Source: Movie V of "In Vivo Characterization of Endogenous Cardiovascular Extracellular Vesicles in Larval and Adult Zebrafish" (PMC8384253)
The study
The authors use zebrafish lines in which a chosen cell type carries a membrane-tethered fluorophore, so that extracellular vesicles (EVs) shed by those cells should also be fluorescent, and image them in living, anaesthetised fish.

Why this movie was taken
It is part of the larval peripheral circulation imaging. It shows a vessel in the caudal haematopoietic tissue of a 3 days post-fertilization Tg(kdrl:mCherry-CAAX); Tg(mpeg1:EGFP) larva. Red is membrane-tethered mCherry made by endothelial cells; green is EGFP in macrophage cytoplasm. Single panel, live fluorescence imaging, anterior to the left. White dashed lines in the opening frame mark the endothelium. Printed clock runs from 0.00 to 9.00 s; some frames are duplicates, so playback may pause or repeat. Scale bar 10 µm.

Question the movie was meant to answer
How does a macrophage in the vessel behave over a few seconds, and where is endothelial-derived red signal relative to it and to the vessel lumen?

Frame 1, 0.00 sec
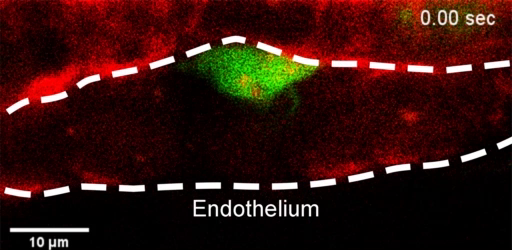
The caudal haematopoietic tissue is a venous niche in the larval tail where blood stem cells lodge and macrophages patrol the sinus walls. Endothelial cells here carry mCherry on their membranes, so any vesicles that bud from them should carry it too, while EGFP fills macrophage cytoplasm. In zebrafish and mammals, macrophages and scavenging endothelium clear circulating particles. The movie asks whether this macrophage samples its surroundings within seconds, and where endothelial membrane lies relative to it.

At the start, the macrophage lies broadly against one wall, about 18 µm long, and bulges nearly halfway across the lumen. That flattened base suggests adhesion strong enough to resist flow. A thin, curved process reaches from its luminal face, probably an actin-driven ruffle or filopodium positioned to touch passing material. Small mCherry-positive spots sit within the cell's outline, and more signal overlaps its edge near the endothelium. The spots could be engulfed endothelial vesicles or debris, but one optical plane cannot exclude membrane above or below, autofluorescence, or mCherry inherited from haemogenic endothelium. A few mCherry spots and a faint haze also occupy the lumen; the spots may be vesicles or larger fragments, and the haze may include out-of-focus wall. No uptake has yet been seen.

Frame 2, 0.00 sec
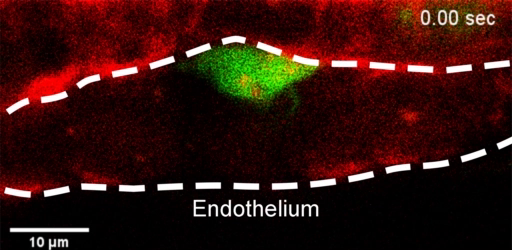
No biological time has passed: the clock still reads 0.00 s and this is a repeat of the opening image, so the macrophage, its curved luminal process and the mCherry spots within its outline are unchanged. This stillness therefore says nothing yet about how firmly the cell adheres or whether the spots in the lumen are drifting or tethered.

The coming seconds can help separate the possibilities. mCherry carried inside the macrophage should move with its cytoplasm, whereas endothelial membrane lying above or below should stay with the vessel wall. Free vesicles in flowing plasma would probably cross this short stretch of vessel quickly, so a luminal spot that stays put would more likely be held by a cell or the wall, or sit in stagnant plasma.

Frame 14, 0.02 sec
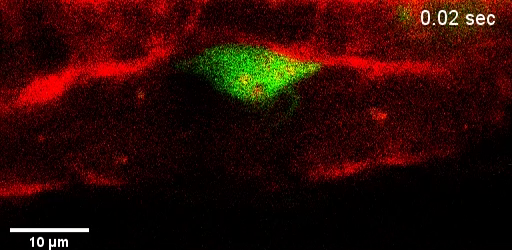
Plasma appears to be flowing past an anchored macrophage. Four mCherry-positive spots in the lumen each have a likely match further anterior: the large one downstream of the opposite wall's thickened stretch and another toward the anterior end move about 4 µm, while two nearer the walls move only 2 to 2.5 µm. On the printed clock, that is roughly 100 to 200 µm/s, slower near the endothelium as drag at a vessel wall would predict, and anterior-directed as expected for venous return toward the heart. The matches rest on two images, so identity is probable, not proven, but they argue against these spots being tethered or in stagnant plasma. They could be endothelial vesicles or larger membrane fragments.

The macrophage and its curved process hold position, so its adhesion resists this flow. The mCherry spots within its outline also stay put, so they are unlikely to be particles drifting past in plasma; internalised material or overlapping endothelial membrane both remain possible.

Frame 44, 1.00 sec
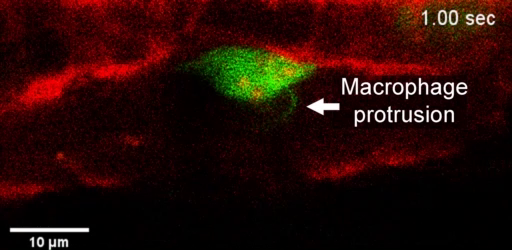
The macrophage stays anchored and keeps its curved process, which the authors now label a protrusion, extended into the lumen for the full second while plasma sweeps past. Its shape wavers only slightly, which fits a probably actin-supported filopodium or the edge of a thin ruffle, since such structures usually remodel over many seconds.

A large mCherry-positive fragment posterior to the macrophage at 0.02 s has a probable match anterior to it by 0.18 s, about 29 µm away. That is roughly 180 µm/s, in line with the earlier estimate, and would mean it passed the process without capture. Other luminal spots come and go, including two toward the anterior end at 1.00 s, so endothelial-derived material is probably still arriving in the flow.

The mCherry spots within the macrophage's outline persist at nearly the same places, which argues against noise. With so little cell movement, they still cannot be separated from overlapping endothelial membrane, and no uptake is visible.

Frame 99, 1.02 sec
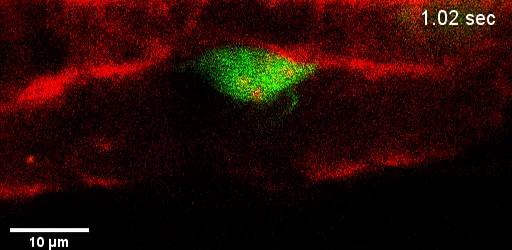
The blood keeps sweeping endothelial-derived material toward the head while the macrophage stays anchored. In 0.02 s, the two mCherry-positive spots in the lumen anterior to the macrophage each shift about 3.7 µm anteriorly and keep almost the same spacing, so they are very probably the same two particles carried along together. That gives roughly 180 µm/s, though rounding of the clock makes this approximate. The agreement with the earlier estimates strengthens the case for free particles in flowing plasma; tethered fragments would not move this far together. Their similar speed fits their similar distance from the nearer wall. Both already lie downstream of the macrophage, so it is unlikely to capture them on this pass.

The macrophage's curved protrusion remains extended, and the mCherry spots within its outline stay put as the luminal pair moves. Those spots therefore belong to the cell or to overlapping endothelium, which this brief interval cannot separate. No uptake is visible.

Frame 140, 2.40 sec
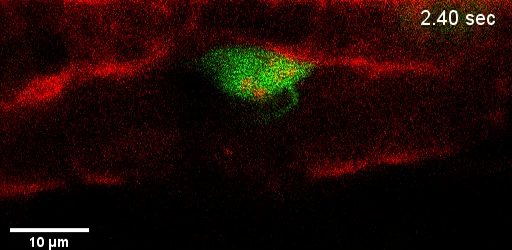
The macrophage is remodelling its protrusion while its body stays anchored. The thin hook seen at 1.02 s lengthens downstream by roughly 2 µm between about 1.5 and 2.1 s, and by 2.40 s it arcs alongside the cell's luminal face, partly enclosing a plasma pocket about 1.5 µm deep that is still open at its downstream end. This probably reflects actin-driven growth or unfolding of a thin ruffle, an early shape that can precede macropinocytosis or phagocytosis. Flow could also stretch or bend a flexible process, since its free end points downstream, and some of it may simply have moved into the optical plane. Over the same interval the cell's thin anterior edge draws back by about 1 µm. The pocket contains no distinct mCherry spot, and closure is not visible, so uptake is not shown.

Endothelial-derived particles keep passing. Most of the distinct spots travel near the middle of the lumen, where flow should be fastest and contact with the macrophage least likely; the one at 2.40 s lies roughly 6 µm from the protrusion. No capture is seen. The mCherry spots within the macrophage's outline persist with less than about 0.5 µm of shift, leaving their location unresolved.

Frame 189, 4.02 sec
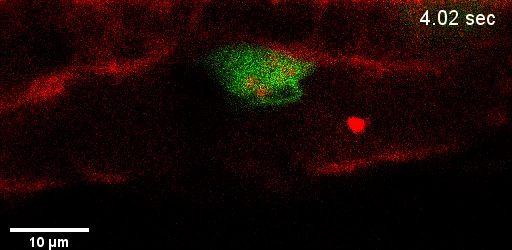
The macrophage is folding its protrusion back onto its body around a pocket of plasma, which resembles the early steps of macropinocytosis. The arc holds its shape until about 2.9 s, then draws in steadily. By 4.02 s its downstream part has moved roughly 1.5 µm toward the cell but the part nearest its root only about half as far, its free end merges with the body, and the pocket has narrowed to a slit about 1 µm deep. That gradient fits an existing ruffle hinging inward, perhaps helped by flow; at over 1 µm/s the free part is probably moving too fast for actin growth alone. The cell's thin anterior edge meanwhile goes on retracting. One optical plane cannot show a sealed vesicle.

The pocket holds no distinct mCherry spot, so any uptake here would be mainly fluid. Particles do reach the ruffle and are swept off it. One skims the protrusion's outer face at 2.92 s, lies elongated against its free end at 2.96 s, and by 3.12 s is well downstream; a second passes within about a micrometre at 3.10 s, and a third within about 2 µm at 3.36 s. None is held. At 4.02 s a bright fragment about 2 µm wide, large for a typical vesicle, lies upstream, about 8 µm away. The spots within the cell's outline shift posteriorly by only about 0.5 µm, and the vessel walls drift the same way by about 0.3 µm, too little difference to place them inside.

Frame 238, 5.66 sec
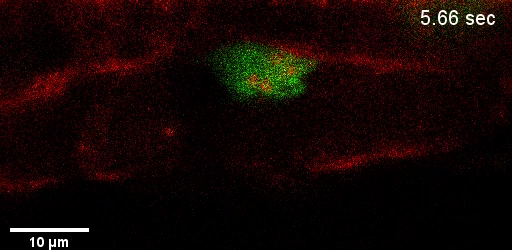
The macrophage goes on pressing its folded protrusion against its body, but the plasma pocket is not yet gone. The slit narrows from about 1 µm deep at 4.02 s to about 0.6 µm at 5.66 s, and it stays in the same posterior lobe, with EGFP-filled cytoplasm all round it in this plane and a small notch beside it on the posterior side. The luminal edge draws in by only about 0.5 µm, more slowly than before. A flattened, sealed vacuole would look like this, but so would a cleft still open above or below the plane. In cultured macrophages even cups that look closed can collapse back into the surface when PI3-kinase is blocked (PMC8355319), so uptake remains unproven.

The lower mCherry spot within the outline moves about 0.7 µm toward the adherent wall, of which about 0.2 to 0.3 µm is drift shared with the tissue. The remainder is only a modest hint that it belongs to the macrophage.

The large fragment at 4.02 s crosses the field at about 170 µm/s, staying more than 3 µm from the cell. At 5.22 to 5.32 s another particle passes within about 1.5 µm of the luminal face, at roughly 110 to 130 µm/s, and is not held. From 5.60 to 5.66 s a faint mCherry crescent moves downstream at about 150 µm/s and becomes part of an outline about 10 µm across. It is probably a passing blood cell with inherited or attached mCherry membrane.

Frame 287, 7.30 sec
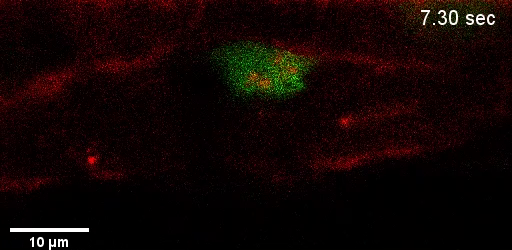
The macrophage has largely stopped changing its outline, its luminal edge moving by less than about 0.5 µm, but it still holds the folded pocket. The slit seen at 5.66 s stays in the posterior lobe throughout, flattening from about 0.6 to 0.4 µm deep and filling with EGFP signal until it is only slightly darker than the cytoplasm at 7.30 s. A structure that shrinks in place for seconds is either a small sealed vacuole being flattened or moving partly out of plane, or a cleft squeezed shut; neither is distinguished here.

Close contact with circulating material does not guarantee capture. From 6.06 to 6.22 s an mCherry particle travels along the macrophage's luminal face, within about 1 to 2 µm of it, at only about 70 µm/s, less than half the usual mid-lumen speed and as expected where drag slows plasma beside a surface. It nevertheless leaves, with no new signal in the cell. The mCherry spots within the outline persist with little movement, so they probably predate this episode.

Flow still delivers varied endothelial-derived material. The trailing side of the outline seen at 5.66 s is carried downstream through 5.76 s, consistent with a passing cell. At 7.30 s a bright spot trails a strand about 9 µm long upstream, possibly one edge of another blood cell or a membrane tether rather than a lone vesicle.

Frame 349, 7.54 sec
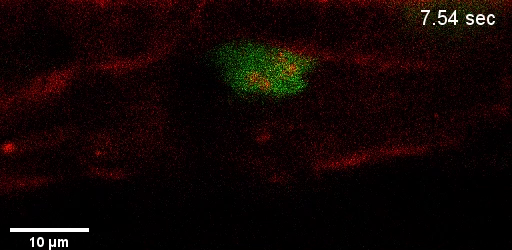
The macrophage seems to be holding previously acquired endothelial material while new material passes it by. The authors now mark three mCherry spots within its outline as intracellular compartments, probably endosomes, phagosomes or lysosomes. mCherry keeps its fluorescence in lysosomes (PMC3931630), so engulfed membrane could stay visible long after uptake. The spots barely move between 7.30 and 7.54 s and keep their spacing. That fits stored cargo, but their location still rests on a single plane, and neither their uptake nor its source has been seen. An unmarked signal nearer the adherent wall is harder to separate from endothelium.

Flow remains fast. The strand-trailing spot seen upstream at 7.30 s can be followed past the macrophage to the anterior end, covering 34 µm in 0.20 s (about 170 µm/s) and another 8.6 µm from 7.50 to 7.54 s, without capture. By 7.46 to 7.50 s it sits at the leading tip of a faint, tapered outline roughly 10 µm long, so it is more probably a bright patch on a blood cell, or material carried with one, than a free vesicle. At 7.54 s a fainter particle lies about 5 µm from the macrophage's luminal face, without contact.

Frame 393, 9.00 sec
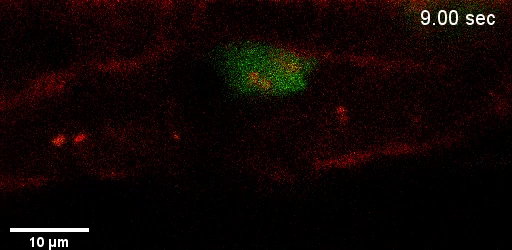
The macrophage ends the movie compact and adherent, with its outline and posterior notch nearly unchanged and no new protrusion. The last trace of the folded pocket fades to the brightness of the surrounding cytoplasm by about 8.4 s, leaving no visible vacuole; it may have collapsed, shrunk below what the image resolves, or left the plane. The mCherry spots within the outline keep their arrangement through 9.00 s. Their persistence while luminal particles come and go fits stored cargo, though it does not reveal when or how that cargo was acquired.

Endothelial-derived particles keep streaming past. One lies about 5 µm beyond the macrophage's luminal face at 8.50 s and a probable match is already downstream at 8.58 s, about 200 µm/s, with no new signal in the cell. At 9.00 s two bright particles about 3 µm apart travel downstream while another approaches from upstream. The pair keeps its spacing from 8.94 s, so the two are probably joined or borne by the same cell. Some luminal particles show traces of EGFP-channel signal, perhaps autofluorescence or macrophage-derived material, but it is too weak to interpret.

No capture is visible over 9 s. Uptake may be infrequent, need slower or wall-bound particles, or occur outside this plane.

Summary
In the caudal haematopoietic tissue, macrophages sit on vessel walls where they can meet circulating material. Here one stays attached to the endothelium while plasma carries mCherry-positive, endothelial-derived particles toward the head, at about 70 µm/s beside the cell and up to about 200 µm/s in mid-lumen. At 0.00 to 1.02 s the macrophage holds a thin, curved protrusion in the lumen. By 2.40 s this has lengthened into an arc around a pocket of plasma. From about 2.9 s it folds onto the body, and the pocket flattens from about 1 µm deep at 4.02 s to 0.6 µm at 5.66 s, then fades by about 8.4 s. This resembles macropinocytosis, although a sealed vesicle is never shown. The cell's anterior edge also draws back by 1 to 3 µm relative to the tissue, mostly before 4 s, leaving a more compact cell that changes little after 7.30 s.

Three mCherry spots stay within its outline throughout, nearly keeping their arrangement while luminal particles pass within a fraction of a second. They are probably cargo acquired earlier. Several particles skim the protrusion or luminal face (2.96, 3.10, 5.30 and 6.06 to 6.22 s), but each is carried on and none is visibly captured.

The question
Partly answered. The macrophage stays attached but remodels within seconds: its protrusion is extended at 1.00 s, looped at 2.40 s and absorbed into a compact outline by 7.30 s. Endothelial mCherry lies in the vessel walls, in moving luminal particles (paired frames at 1.00 and 1.02 s, and 7.50 and 7.54 s; also 9.00 s), and in spots within the macrophage's outline, which the authors label intracellular in the 7.50 s view. By 9.00 s those spots have shifted about 0.7 to 1.5 µm, but the surrounding tissue drifts by about 0.8 µm too. The remaining 0.2 to 0.6 µm, and a slight closing-up of the two lower spots, only weakly favour an internal location. A single plane cannot confirm it, and the movie does not show uptake or prove that particles are vesicles.

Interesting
The ruffle folds around plasma with no distinct mCherry particle inside, so the macrophage may sample fluid regardless of particle contact. Folding and a pocket that persists for seconds are clear; fluid uptake is uncertain. Injected fluorescent dextran with fast volumetric imaging, with and without an actin or PI3K inhibitor, would test it.

The macrophage's thin anterior, downstream end retracts while the ruffle extends and folds, and its posterior end, once tissue drift is allowed for, also draws in by about 1 µm. Shortening from both ends fits contraction or rounding better than upstream crawling. I am moderately confident: the retraction remains after allowing for dimming, but the opposite wall also moves inward by about 0.5 µm relative to the adherent wall, so a slow change of focal plane could contribute. Longer volumetric imaging with a macrophage membrane marker, and with flow slowed, would separate these.

The mCherry particles vary: a fragment about 2 µm wide (4.02 s), faint outlines about 10 µm across that move with the flow (5.66 s, and 7.46 to 7.50 s with a bright spot at the leading tip), and a close pair (9.00 s). Some are therefore probably blood cells or cell fragments bearing mCherry rather than small vesicles. Diversity is clear, though motion and blur distort size; identity is open. Faster imaging with blood-cell and apoptosis markers would help.

